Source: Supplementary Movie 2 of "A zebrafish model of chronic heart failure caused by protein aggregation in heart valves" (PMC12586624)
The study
The authors made a transgenic zebrafish line, called tomato, that carries the red fluorescent protein DsRed under the promoter of tph2, a gene of serotonergic neurons. They compare the hearts of tomato fish with those of wild-type fish. All fish are on the transparent casper background. Fish are sorted at 3 days by whether red fluorescence is seen in the brain; those without it are called wild type.

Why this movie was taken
It is one of four movies of the heart region at 14 days post-fertilization (wild type and tomato, each in brightfield and in red fluorescence). This one is a living wild-type fish viewed with the RFP filter. It is a single view with a round field. Red would report DsRed if present, but this fish should not carry the transgene; the paper does not say what any red signal in it comes from. No structures are labelled, and the frame interval, playback speed and scale are not given.

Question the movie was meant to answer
Under the RFP filter, what signal is seen in the heart region of a 14-day wild-type fish, for comparison with a tomato fish?

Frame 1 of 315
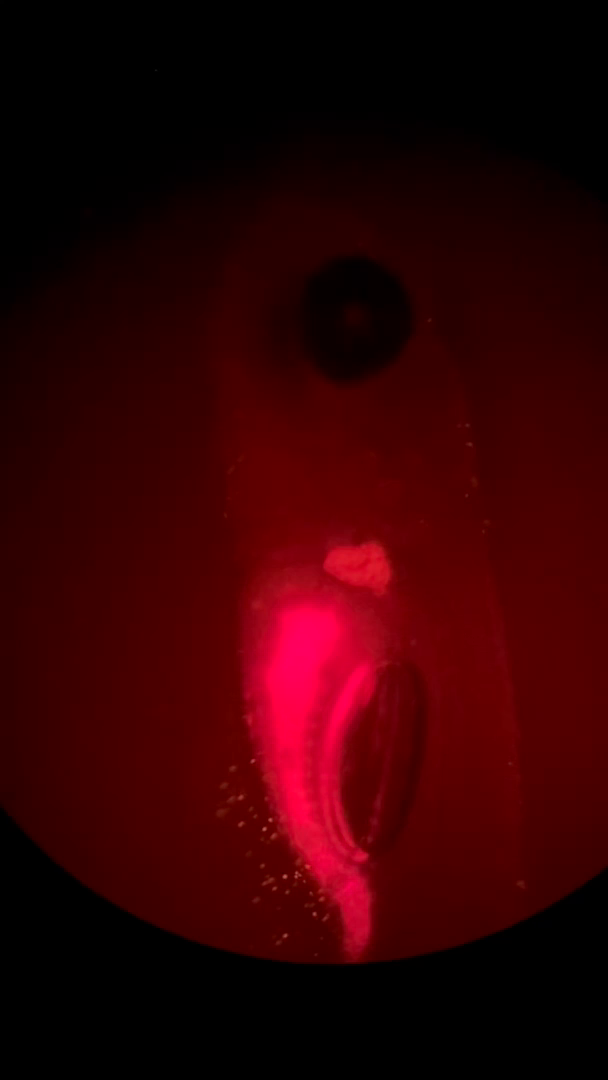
This is a living 14-day zebrafish larva whose heart, a single atrium feeding a single ventricle and then the elastic bulbus arteriosus, should lie on the ventral side between the gills and the front of the gut. It pumps venous blood forward through the gills by rhythmic contraction. Casper fish lack most body pigment, so organs can be seen through the skin, but the retinal pigment epithelium persists and the eye stays dark. Because this fish should carry no tph2-driven DsRed, the movie asks how much red the tissues or their contents give off on their own.

At this moment the heart region shows only a dim glow, with no distinct chamber outlined. The strong signal instead fills an elongated, tapering structure along the belly, best read as the intestine, beside the dark, gas-filled swim bladder, whose rim probably reflects and bends gut light. Ingested food is the likeliest source, since algal pigments and feed fluoresce red in other larvae, although bile or gut tissue could contribute. A separate granular clump lies between the eye and gut; it may be food in the pharynx or oesophagus, but its identity is uncertain. A single frame cannot show whether the heart is beating or the gut is moving.

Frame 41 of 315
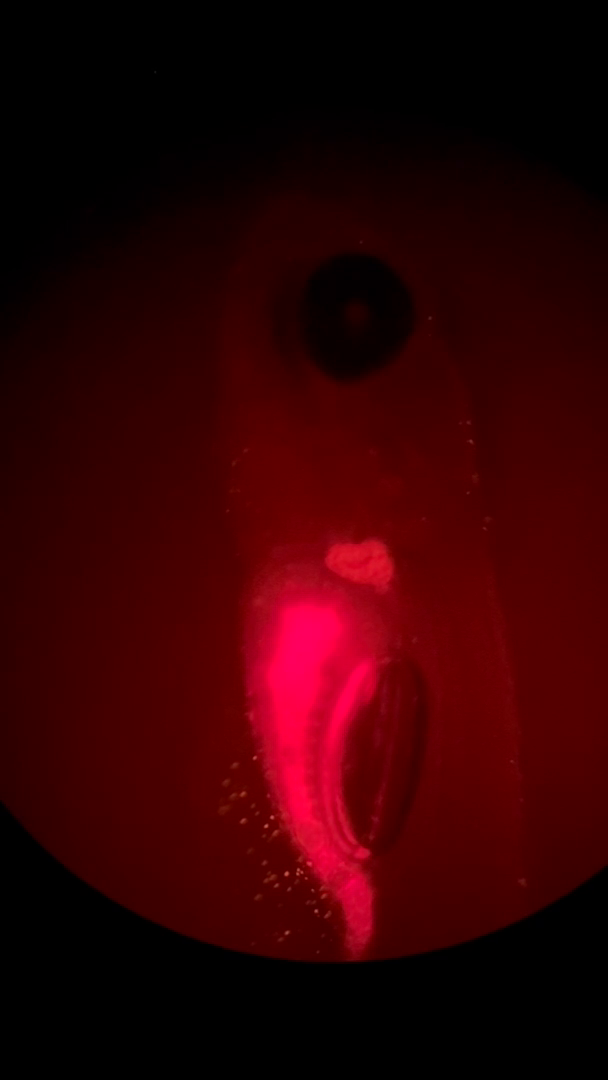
The larva is breathing. Twice in this interval, near frames 11 and 24, it completes a pumping stroke: the specks along the throat floor, below the gills, creep toward the head and inward, then swing back toward the tail. As the floor drops, the granular clump and the front of the gut are jolted toward the belly within two or three frames and then recoil slowly. The eye barely takes part, so this is a local movement and not body drift. Raising and dropping the hyoid and gill floor would do this, and a wild-type larva in the companion brightfield movie shows the same stroke at its throat margin. Zebrafish larvae breathe irregularly until about 8 days [PMC9923008]. Active breathing argues against deep anaesthesia, although the fish is probably held or lightly sedated.

The gut sends no constriction along its contents, which keep their taper. Much of the bulb is too bright to measure, so only its outline is informative. The clump is carried along without changing shape, unlike a chamber that fills and empties.

The heart region, between the gills and the front of the gut, gives only diffuse light. No chamber wall or beat stands out, so myocardium and blood lack enough red signal to reveal a beat here; the heart has not necessarily stopped.

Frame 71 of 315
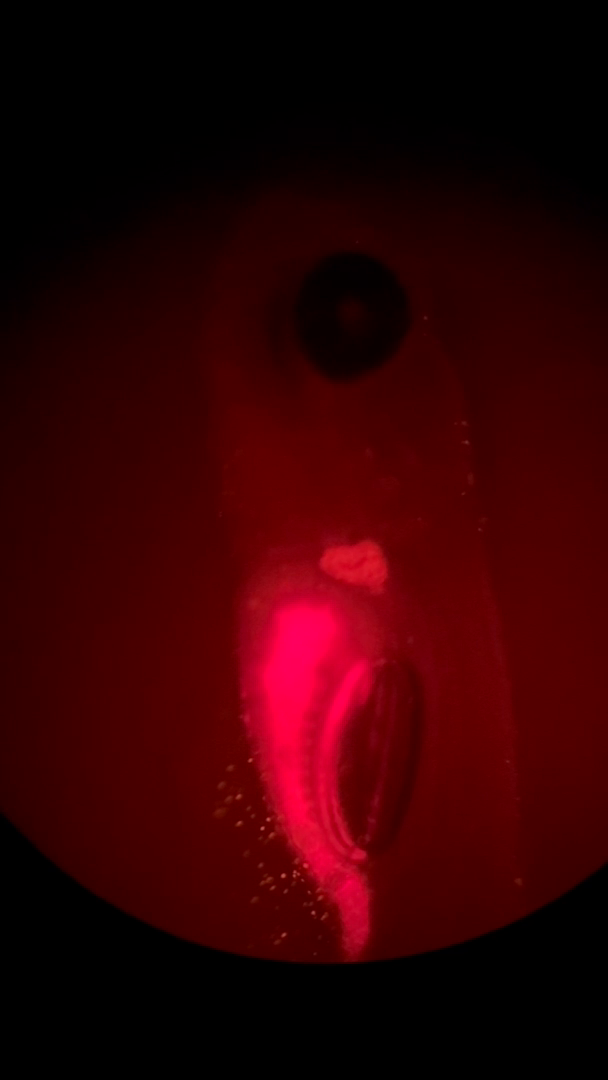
The larva keeps breathing, with further strokes near frames 42 and 55. Each time the throat-floor specks move headward and then back, and the clump and front of the gut jolt toward the belly while the eye stays nearly still. A third stroke may begin at about frame 70, with only a weak jolt. The larger shift at that moment carries the eye, clump, gut and swim bladder together with the edge of the field, so it is a camera movement.

The gut still shows no contraction wave. The wide front of the glowing column fits the intestinal bulb, where zebrafish, which lack a stomach, hold food before it passes into the narrower intestine [PMC8821699]. Its border facing the swim bladder is scalloped, probably by folds of the gut lining. These scallops keep their spacing, as expected if the muscle of the wall is not squeezing there; the jolts displace the gut without pinching it.

The clump keeps its shape. It is sharper than the gut signal and differs slightly in hue, so I would hold the packed-food reading more loosely.

The heart region remains diffuse, with no resolvable chamber or beat. So far, this wild-type heart gives no distinct red signal above the surrounding haze.

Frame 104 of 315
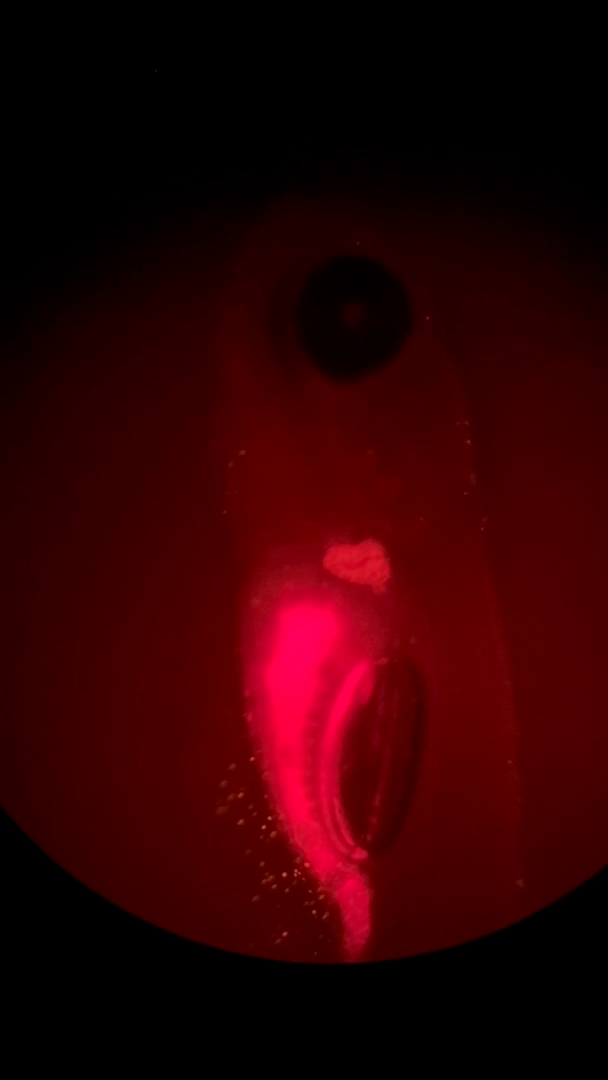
The larva has raised its throat floor again. Two strokes pass, near frames 82 and 91, each ending in a bellyward jolt of the clump and gut front, and by the end the specks on the ventral margin have again moved headward and inward while the eye has shifted much less. They are also at their clearest, as they have been late in the raising phase of earlier strokes, so the tissue probably swings into focus. Raising of the hyoid and gill floor during buccal pumping, which drives water over the gills, fits this best. The strokes come every 9 to 18 frames, so this is a fairly regular rhythm and not a single twitch or a body roll.

The intestine itself remains quiet: its contents and scalloped border keep their shape, with no travelling constriction. The granular clump is displaced by each stroke but keeps its outline. In the heart region there is still only haze, so although neighbouring tissue moves rhythmically, no distinct red-emitting chamber appears.

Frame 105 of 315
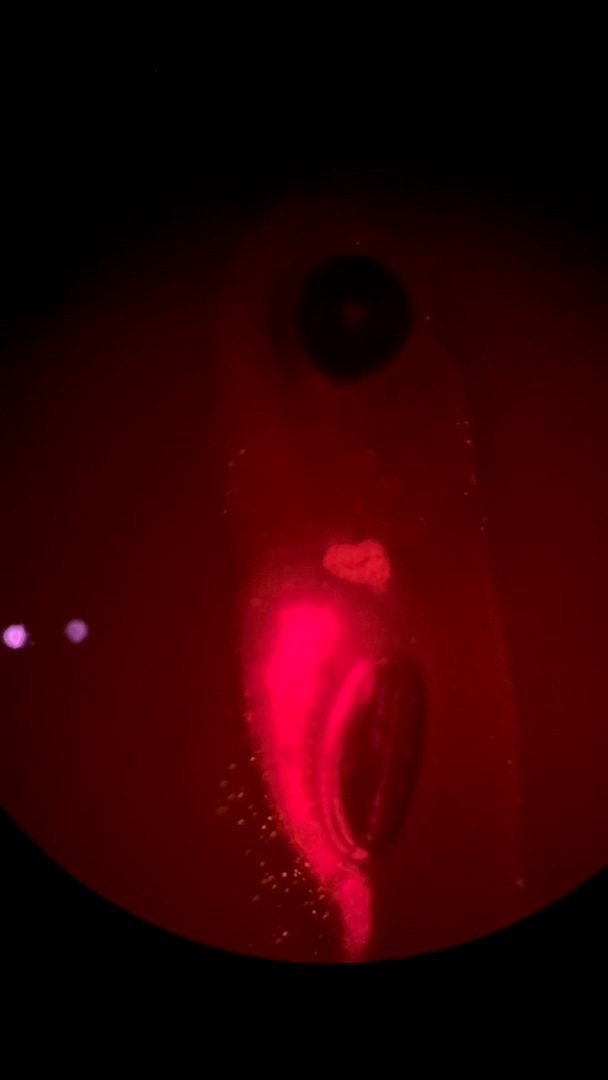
The larva itself does not visibly change over this single-frame step. The throat floor stays in the raised position of the last note, with the specks along its margin in the same places, which fits the top of a breathing stroke before the floor drops. The gut contents and granular clump keep their shape, and the heart region still gives only diffuse haze with no chamber outline.

Two round spots appear for this frame in the medium on the belly side, well away from the skin. They have flashed this way from early in the movie, one frame at a time, every seven or eight frames, which is more regular than the breathing strokes. No tissue connects them to the fish, and their hue differs from that of the gut. A clock-like flash fits stray light from a blinking lamp or a reflection in the optics, and rules out drifting particles or an organ. They should not be counted as DsRed or as signal from the heart.

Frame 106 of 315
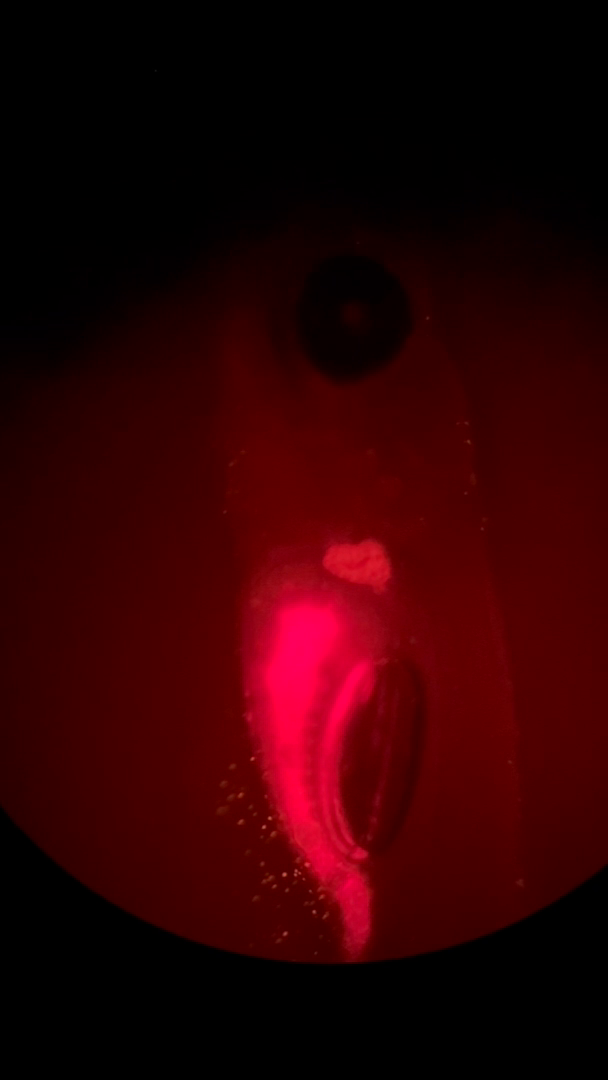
The larva shows no visible change over this single-frame step. The specks along the throat floor keep their positions, so the floor is still raised at the top of its breathing stroke and has not yet dropped. The gut contents, scalloped border and granular clump also keep their shape, with no sign of contraction.

The two spots in the medium vanish together after a single frame, without drifting or leaving a trail, as in their earlier flashes. The specks and the area around the head look slightly dimmer, but so does the nearby medium, so this is probably a lighting or recording change and not a loss of tissue fluorescence. The heart region still gives only diffuse haze, with no chamber outlined.

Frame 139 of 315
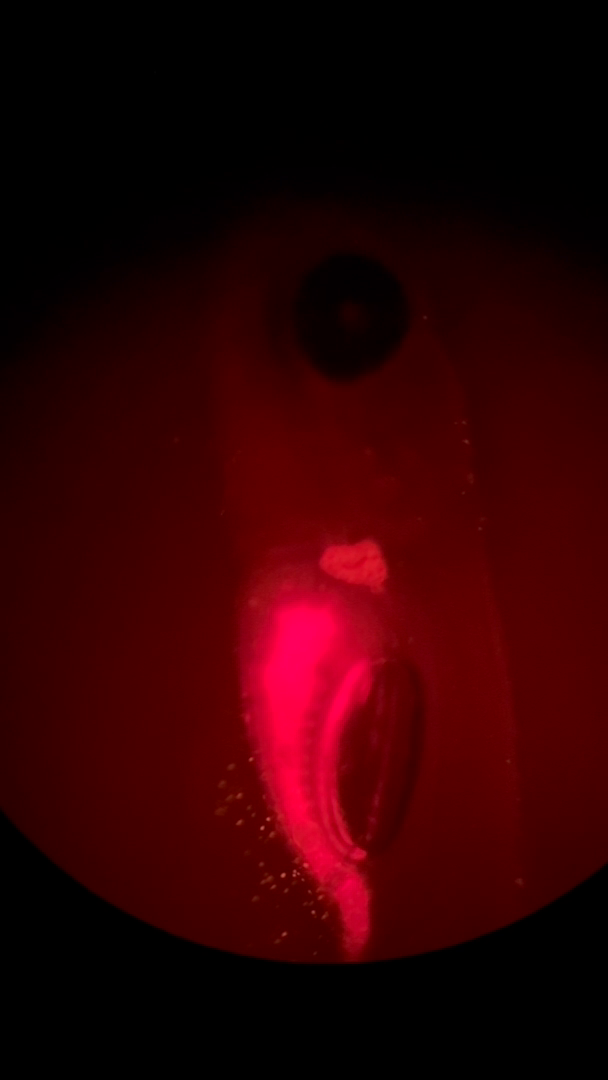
The larva has lowered its throat floor again, at the end of the third stroke in this interval. The strokes fall near frames 107, 125 and 138. In each, the floor specks creep headward and then swing back, and the clump and front of the gut jolt toward the belly. Just after the last one, the ventral margin below the gills bulges outward and its specks blur. A local movement that goes both ways and repeats supports the hyoid and gill floor working as a pump. The small shift that the eye shares with the trunk is mostly camera movement, since the field edge shifts too.

The specks beside the rear gut keep their pattern and are nudged with the gut at each stroke. They lie where the thin fin fold runs below the belly, so they are probably in or on it. Xanthophores, which casper fish retain and whose pteridines can fluoresce, are a plausible source; attached debris is another.

The gut still shows no contraction wave, and the heart region no distinct chamber. The paired spots outside the body keep flashing without moving the fish, as expected of stray light.

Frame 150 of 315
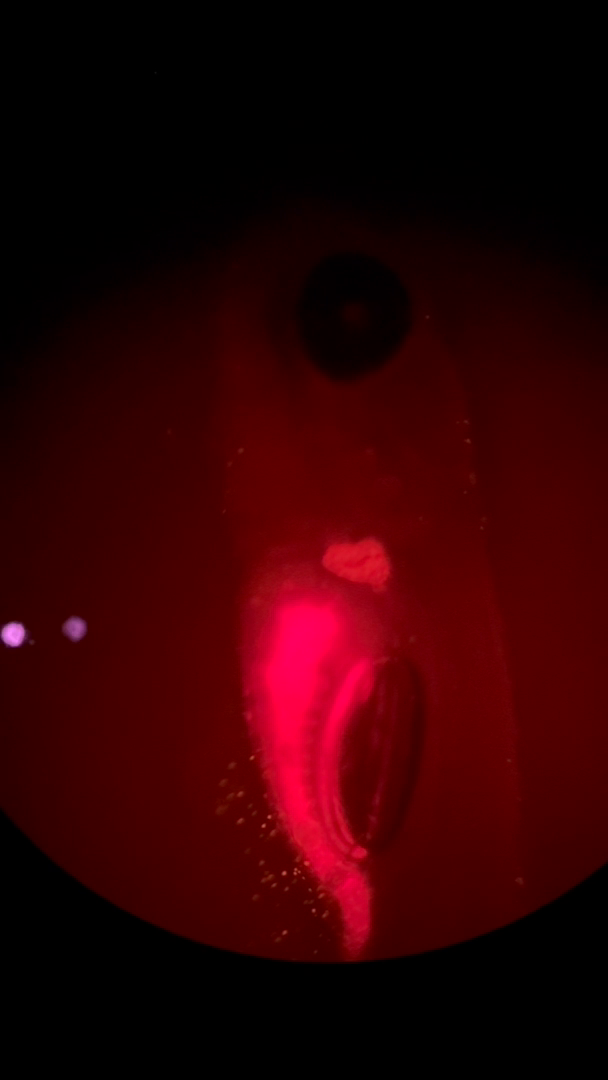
The larva passes from one breathing stroke toward the next. Its throat floor finishes dropping within the first few frames and then rises: the specks on its margin move headward and become clearer by the end. The granular clump and the front of the gut meanwhile recoil from the belly toward the back, by roughly two percent of the eye's diameter, and the swim bladder moves much less. This slow recovery has followed each earlier jolt, so it is the filling and raising half of the pumping cycle and not a drift of the whole fish.

The intestinal wall shows no travelling constriction, and its contents keep their taper. The specks beside the rear gut hold their spacing, consistent with cells or debris fixed to the fin fold. The heart still cannot be told apart from the haze around it, so its beat remains unreadable in this channel.

The paired spots flash twice, each time in nearly the same place, which further supports stray light over any biological source.

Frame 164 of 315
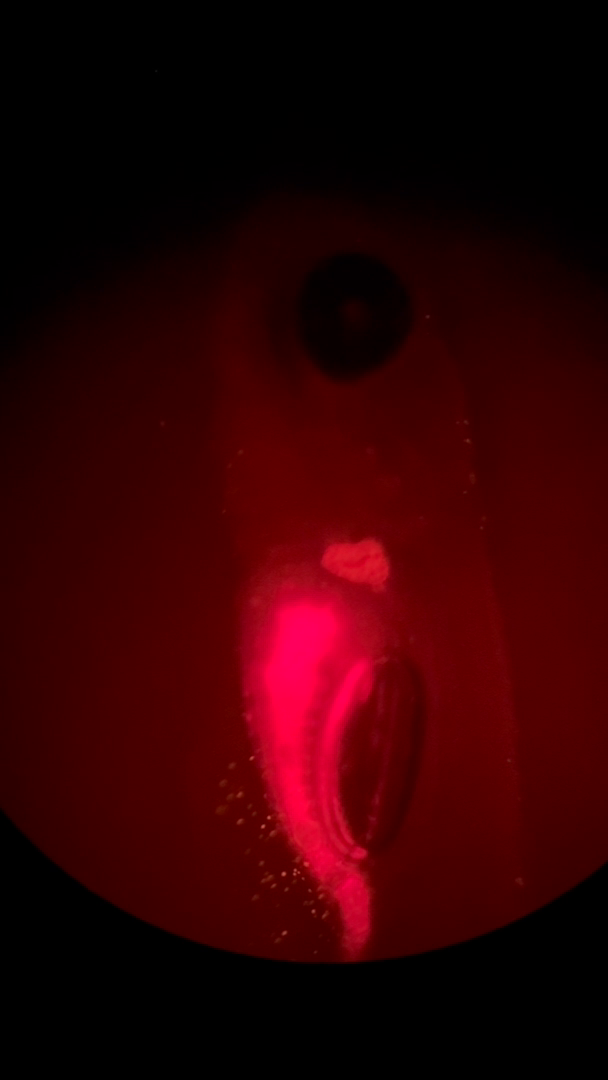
The larva makes a strong breathing stroke near frame 152. Its clump is first tugged toward the back and then thrown toward the belly within about two frames, by roughly four percent of the eye's diameter relative to the swim bladder, the largest such jolt so far. The front of the gut follows. The throat-floor specks blur and swing tailward until about frame 156, showing the floor dropping, and then sharpen and move headward again. By the end the floor is raised and the next stroke is beginning.

A faint speck beyond the margin moves outward and toward the head steadily, with no trace of the stroke rhythm. It is probably a particle in the water and not part of the fish.

The gut wall shows no travelling constriction, and its contents and scalloped border hold their shape while being shaken. The specks beside the rear gut keep their pattern, as expected if they are fixed to skin or fin fold. The heart still gives no distinct signal above the haze, so this view shows neither its chambers nor its beat.

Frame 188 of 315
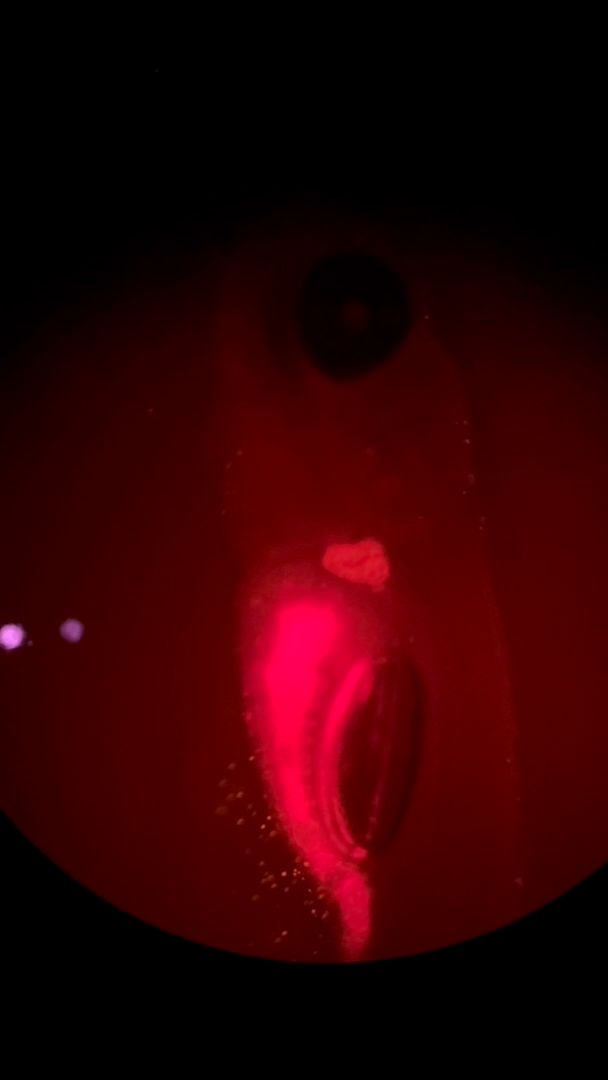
The larva continues to breathe, with strokes near frames 164 and 178. After each, the throat-floor specks swing tailward and then creep headward again, and by the end the floor is close to its raised position, much as it began. The second stroke jolts the clump and front of the gut only weakly against the swim bladder, so stroke strength varies. The eye hardly takes part in either.

The faint speck beyond the throat margin keeps drifting outward and toward the head without turning back, so it is probably a particle carried in the water. Without a frame interval, its path cannot show whether gill flow or a passive current moves it.

The gut wall sends no constriction along its contents, and the granular clump keeps its outline, so it is moved by its neighbours and does not pump. The heart region remains an even haze with no chamber edge or local change in brightness, so the movie still shows no distinct cardiac red signal in this wild-type fish. The paired flashes beside the body recur without any response in the tissue and remain best read as stray light.

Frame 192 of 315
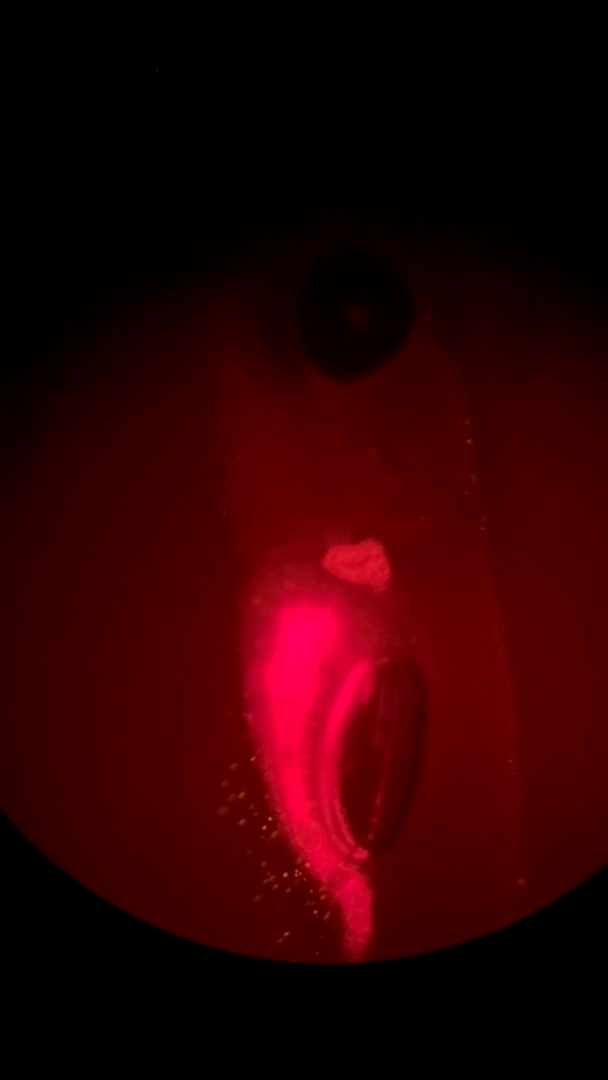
The larva begins to lower its throat floor, with at most a weak jolt of the clump near frame 191. The floor specks start to move back from their headward position and fade step by step. They have faded at this phase of earlier strokes, as the floor swings out of focus. Here the water particle also fades and the medium beside the head darkens, so a lighting or recording change adds to it, and there is no reason to read a loss of pigment-cell fluorescence. The slight shift that the eye, swim bladder and back skin share at the start goes with the edge of the field and is camera movement.

Four frames are too few to show a full stroke, and the strength of the last few has varied.

The intestine holds its contents without a travelling constriction, and the granular clump keeps its shape. The heart region remains haze, with no chamber or beat distinguishable in this channel.

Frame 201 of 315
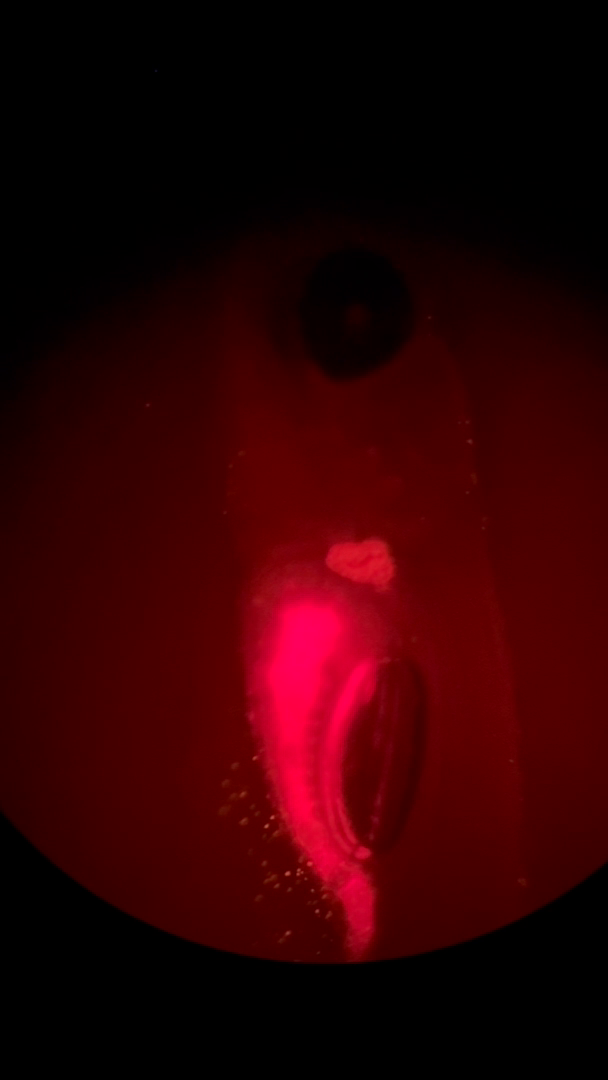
The larva completes the lowering of its throat floor and raises it again. The floor specks reach their tailward position near frame 195, then become visible and move headward and inward by the end. In the last frame or so the granular clump and the front of the gut are drawn together toward the back, by three to four percent of the eye's diameter, while the eye and swim bladder move about half as much or less. This backward tug has come just before the bellyward jolt in earlier strokes, so it is probably the pharynx and gill floor pulling on the front of the gut as they rise.

The gut keeps its taper and scalloped border, with no travelling constriction, and the specks beside its rear part hold their pattern. The water particle ahead of the throat also reappears, so part of the previous fading was a passing lighting or recording change. The tissue between the gills and the clump looks marginally brighter but forms no chamber outline, and the change is no greater than the general flicker. It cannot be read as filling of the heart or as a cardiac red signal.

